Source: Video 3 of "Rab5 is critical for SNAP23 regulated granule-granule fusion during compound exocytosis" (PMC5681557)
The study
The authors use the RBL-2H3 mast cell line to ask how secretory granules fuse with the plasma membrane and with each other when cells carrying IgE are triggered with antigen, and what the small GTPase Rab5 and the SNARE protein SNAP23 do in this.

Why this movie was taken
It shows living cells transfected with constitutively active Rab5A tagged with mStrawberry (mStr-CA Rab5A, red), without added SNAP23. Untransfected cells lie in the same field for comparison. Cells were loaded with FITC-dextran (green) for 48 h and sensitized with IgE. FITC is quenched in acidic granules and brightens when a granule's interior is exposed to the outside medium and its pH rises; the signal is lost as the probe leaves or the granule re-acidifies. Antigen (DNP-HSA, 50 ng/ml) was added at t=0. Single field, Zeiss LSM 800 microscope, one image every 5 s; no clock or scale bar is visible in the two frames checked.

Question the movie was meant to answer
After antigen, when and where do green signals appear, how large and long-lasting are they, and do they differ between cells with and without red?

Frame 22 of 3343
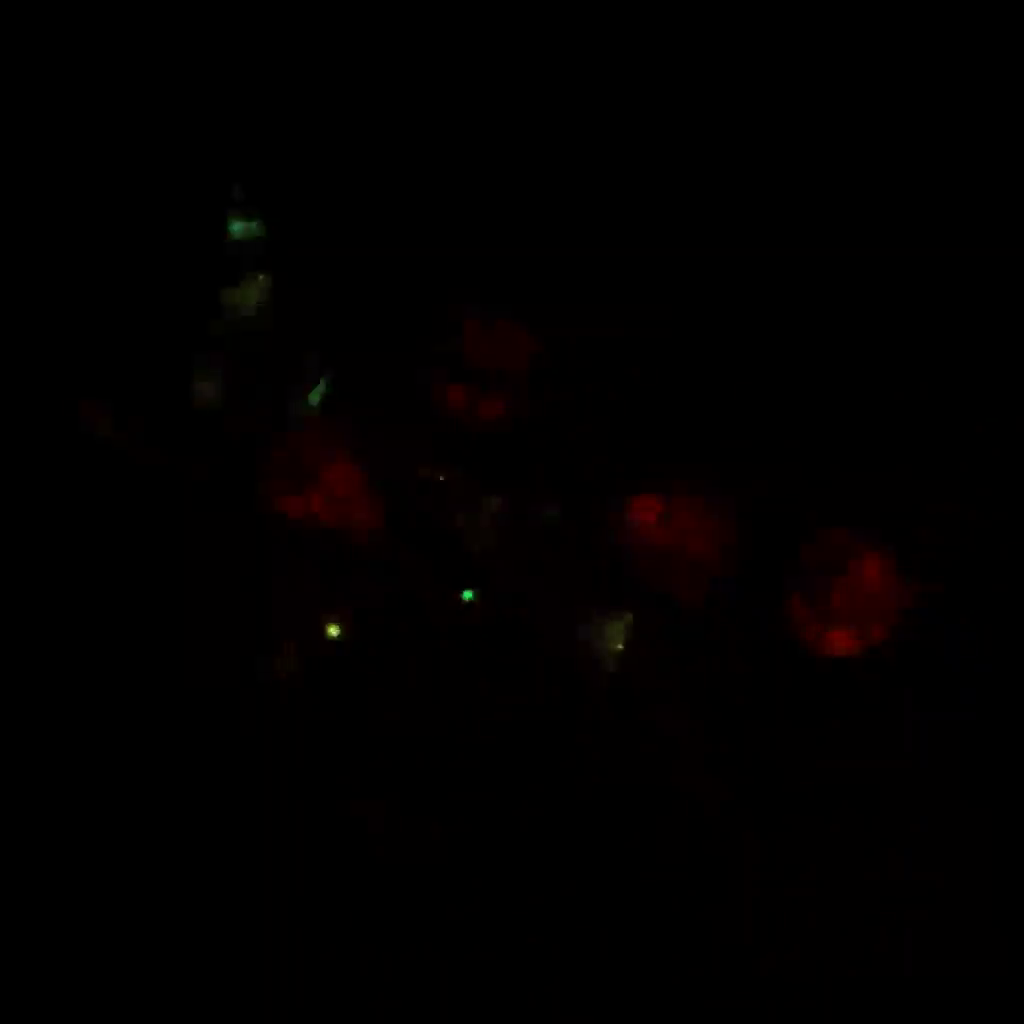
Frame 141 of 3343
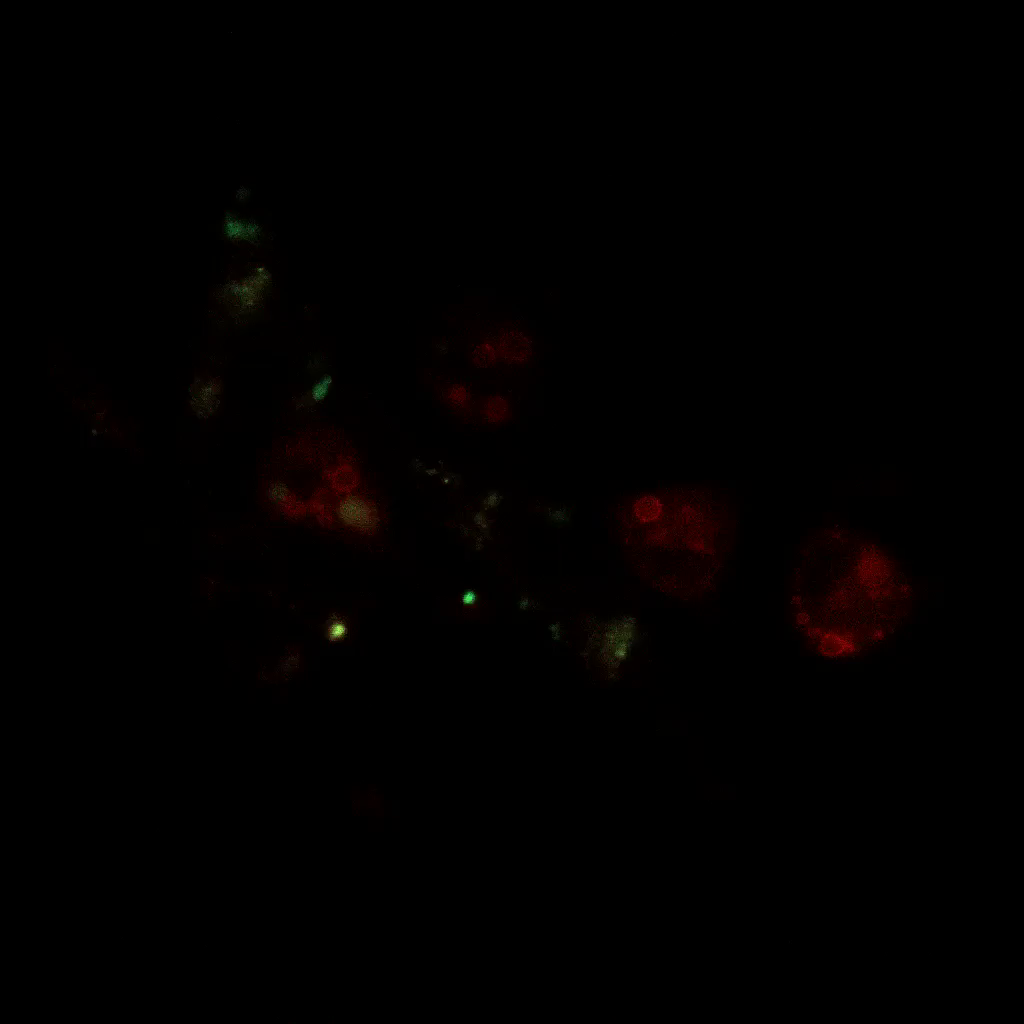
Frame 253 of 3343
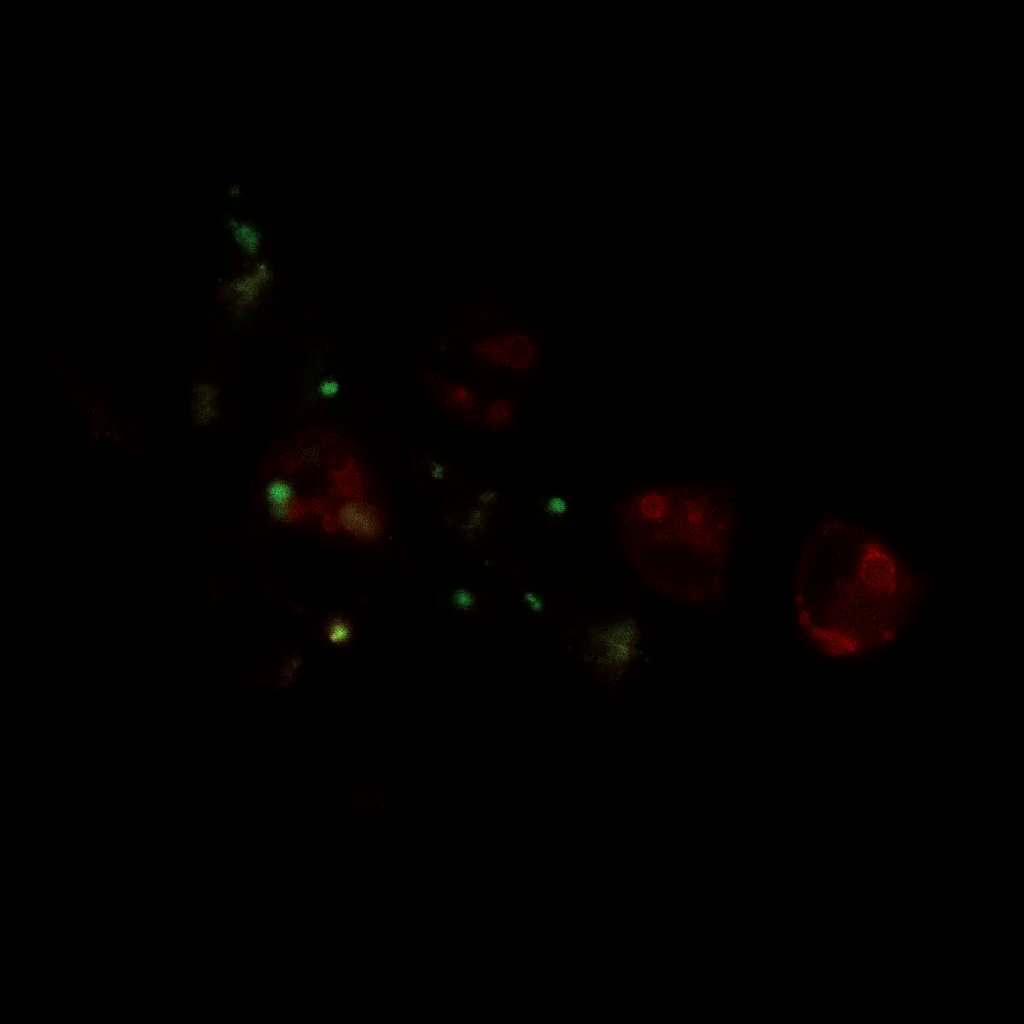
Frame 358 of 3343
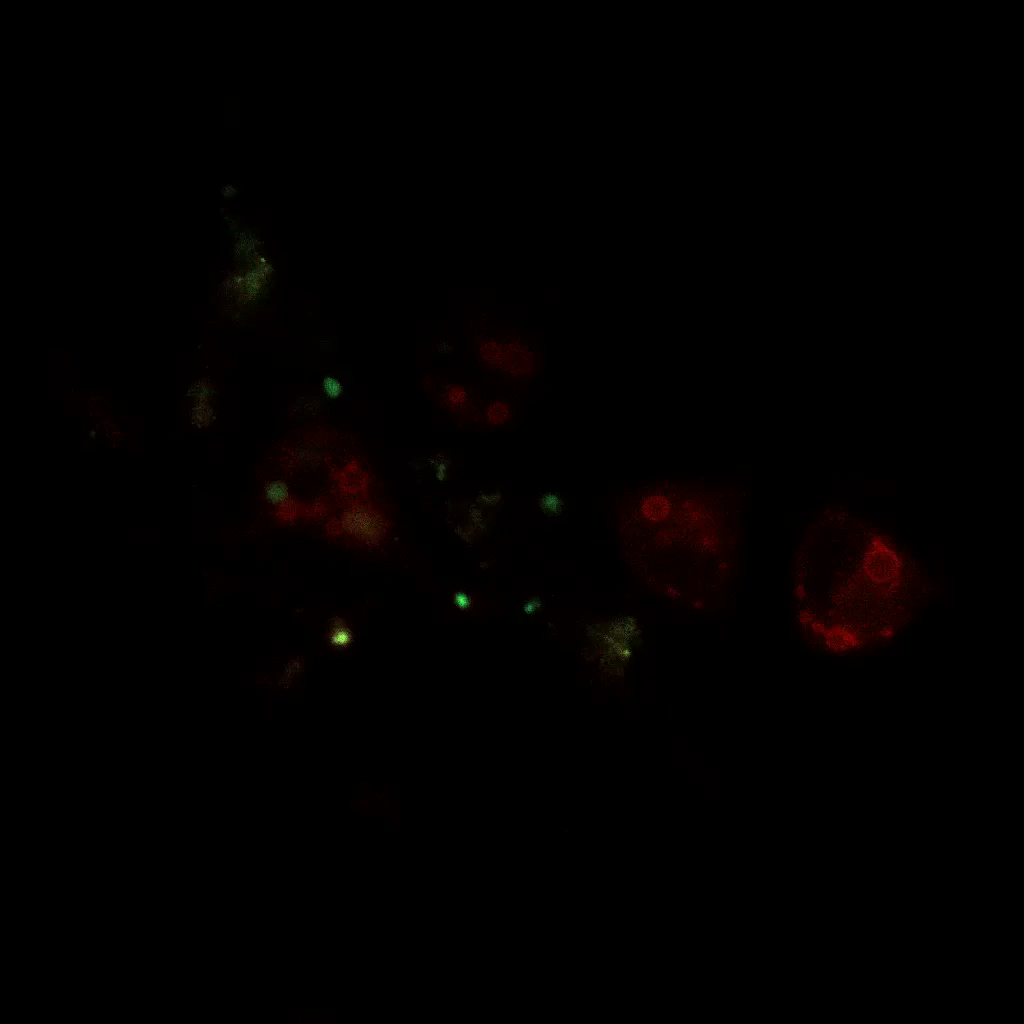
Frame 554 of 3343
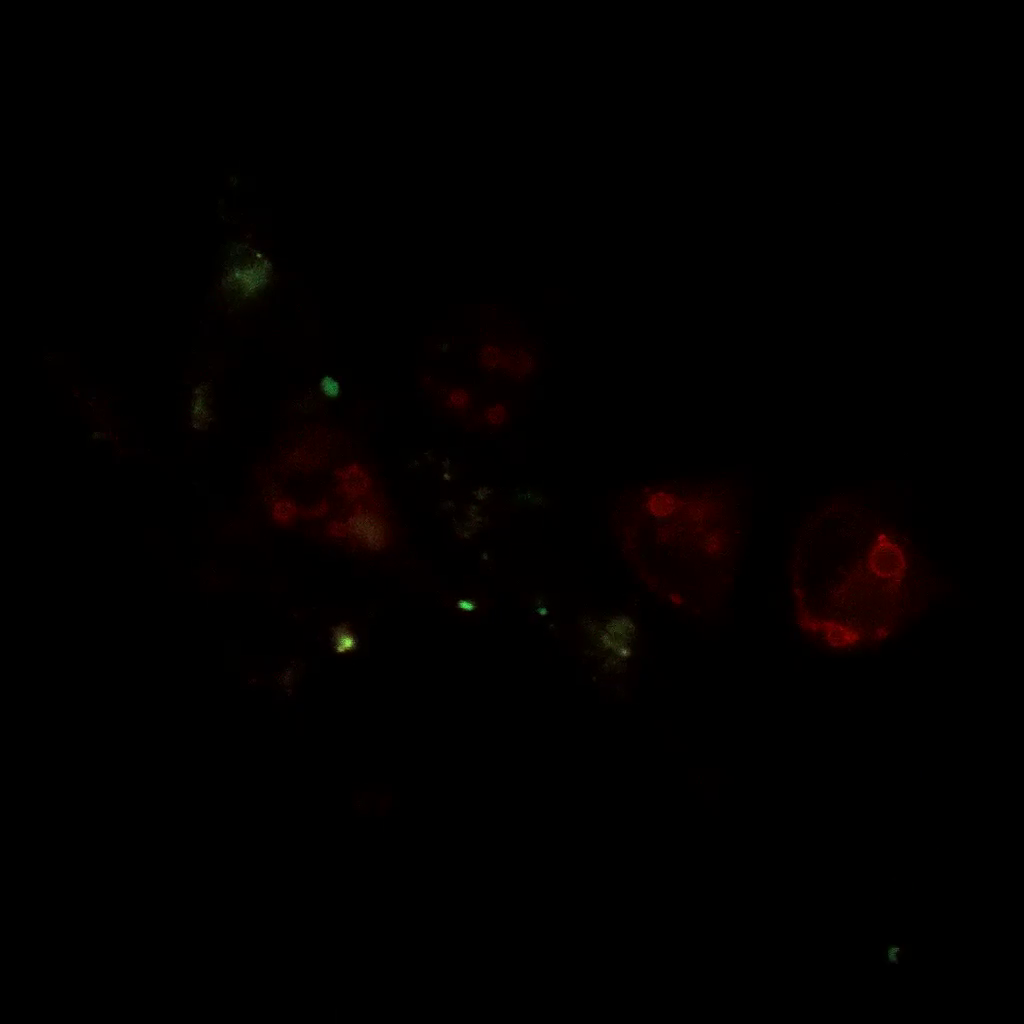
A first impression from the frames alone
A large FITC compartment without an evident Rab5A ring opens, divides into two lobes that fade separately, and does not relight at a later high focal plane. Seen: the edge site brightens strongly by frame 191, looks two-lobed, loses one lobe by about frame 253, and the other fades while staying round until about frame 554. A Rab5A-ringed vesicle next to it stays FITC-dark. Focus rises around frames 191-287 (small spots outside the cell blur), so the onset may be partly focal. At frame 1718, when focus is high again, the site is dark, so the loss is probably real emptying or re-acidification. Inference: two joined or neighbouring granules share an opening or open together but lose signal separately, through a restricted pore or after resealing. The compartment that releases may not be the kind that carries a visible Rab5A coat. Only one of four Rab5A cells does this clearly.

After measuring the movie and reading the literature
Two neighbouring granules open together, fade separately
In one mast cell, two touching granule-sized compartments light up within seconds of each other and go dark at different times while a Rab5A-ringed vesicle beside them stays dark, but the paper already shows such paired events, part of one compartment's apparent loss is a focus change, and in another movie a Rab5A-ringed vesicle does light up.

When an antigen-triggered mast cell opens a granule, the granule loses its acidity and its FITC-dextran lights up. In one Rab5A cell of Video 3 this happens at the cell edge in two touching compartments. The upper is faint from about frame 121, both are faint at 151, and the upper is about fivefold brighter one sampled frame later; the lower peaks around frame 200. The focus reference barely changes at that step and nothing is saturated, so the flash is real. This is one event in one cell.

The two darken separately. The lower falls from 73 to 5 between frames 235 and 277; the upper reaches 4 only at 511, fading more than shrinking. A correction is needed: frame 259 is a single image at another focal plane, and there the supposedly lost lower lobe is a compact bright spot. Its loss was partly focus or shrinkage, though it is dark in another dip image, frame 451. The frame-1717 check is weak because the cell had drifted.

The Rab5A-ringed vesicle beside it stays FITC-dark, with a strong red rim. The opening lobes have no rim of that strength, since most of their red is green bleed-through, but a faint coat is not excluded.

Does this generalize? Paired opening with separate fading recurs once in Video 4 and as a multi-lobed burst in Video 1. It was not seen in sampled frames of the Rab5 knockdown movie or of Video 2, which is too slow to test it. The Rab5A part does not generalize. In Video 4 three opened sites lack a strong rim, but in the other cell a large vesicle with a red rim brightens from 12 to 204. A Rab5A coat therefore does not mark compartments that stay dark. Nor does Rab5A loss on opening hold as a rule: matched-green red falls in Video 4 but not comparably in Video 3.

The source paper already explains this kind of event as sequential compound exocytosis, schemes it, counts it in Rab5A cells, and plots two neighbouring granules with different traces; its Fig. 6h even shows a flashing granule with little rim beside a ringed one. Supplementary Fig. S2 gives only whole-cell traces for control cells.

Untested: whether the lobes share a lumen, whether the pore reseals, and whether darkening is emptying or re-acidification. FITC alone cannot tell. What remains is one more, carefully measured example of a published behaviour, of low interest.

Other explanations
1. Independent neighbours that open without fusing to each other: about 30%. For: separate loss, persistent valley, gap at frame 259 (row value 13 between 107 and 91). Against: near-simultaneous onset.
2. Pure focus artefact: about 3%. Against: fivefold rise in one sampled step with steady references. Focus does contribute to the lower lobe's apparent loss.
3. Re-acidification after resealing instead of emptying: about 30%, overlaps with the best explanation, not separable here. For: the upper lobe fades more than it shrinks.
4. A Rab5A coat too dim or blurred to see: about 45%. For: weak rim at 265-325 and raised red before opening. Against: no rim at 331-420.
5. The opening class of compartment simply lacks a Rab5A ring: about 5% as a rule. For: in Video 4, three opened sites show no rim as bright as the neighbour's (red 22 or sloping, against a rim of 60). Against: a red-rimmed vesicle in Video 4 brightens strongly.
6. Bleed-through read as Rab5A: accounts for most raw red over the bright lobes.

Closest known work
PMC5681557, the source (opened in parts; Fig. 6 viewed): nearest. Same assay and same kind of event, with two neighbouring granules traced separately in Fig. 6f (Video 4, with SNAP23). Left as new: one more example, without added SNAP23, and the finding that part of its lobe loss is focal.
PMC6442490 (opened at keyword passages): review by the same field defining sequential and multigranular exocytosis, kiss-and-run and cavicapture. Same concepts; no per-lobe fading or Rab5 coat scoring in the passages read.
PMC11795275 (search result only, not opened): compound exocytosis in beta cells with another probe.
Six searches showed nothing closer in titles and openings.

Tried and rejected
Ringed vesicles as a non-releasing class: contradicted by the rimmed vesicle that brightens in Video 4. Rab5A loss on opening as a rule: not in Video 3. Red ring around the lobes: at most a weak rim after bleed-through correction. Video 3's bleed-through curve applied to Video 4 gave implausibly low red at peak green, so only matched-green values are used there. The first control-ring fit hit its search edge; the repeat found the ring. The first Video 4 event scan ran out of memory; a coarser scan worked and recovered the known events. Setting the image period from the Fig. 6 flash was inconclusive.

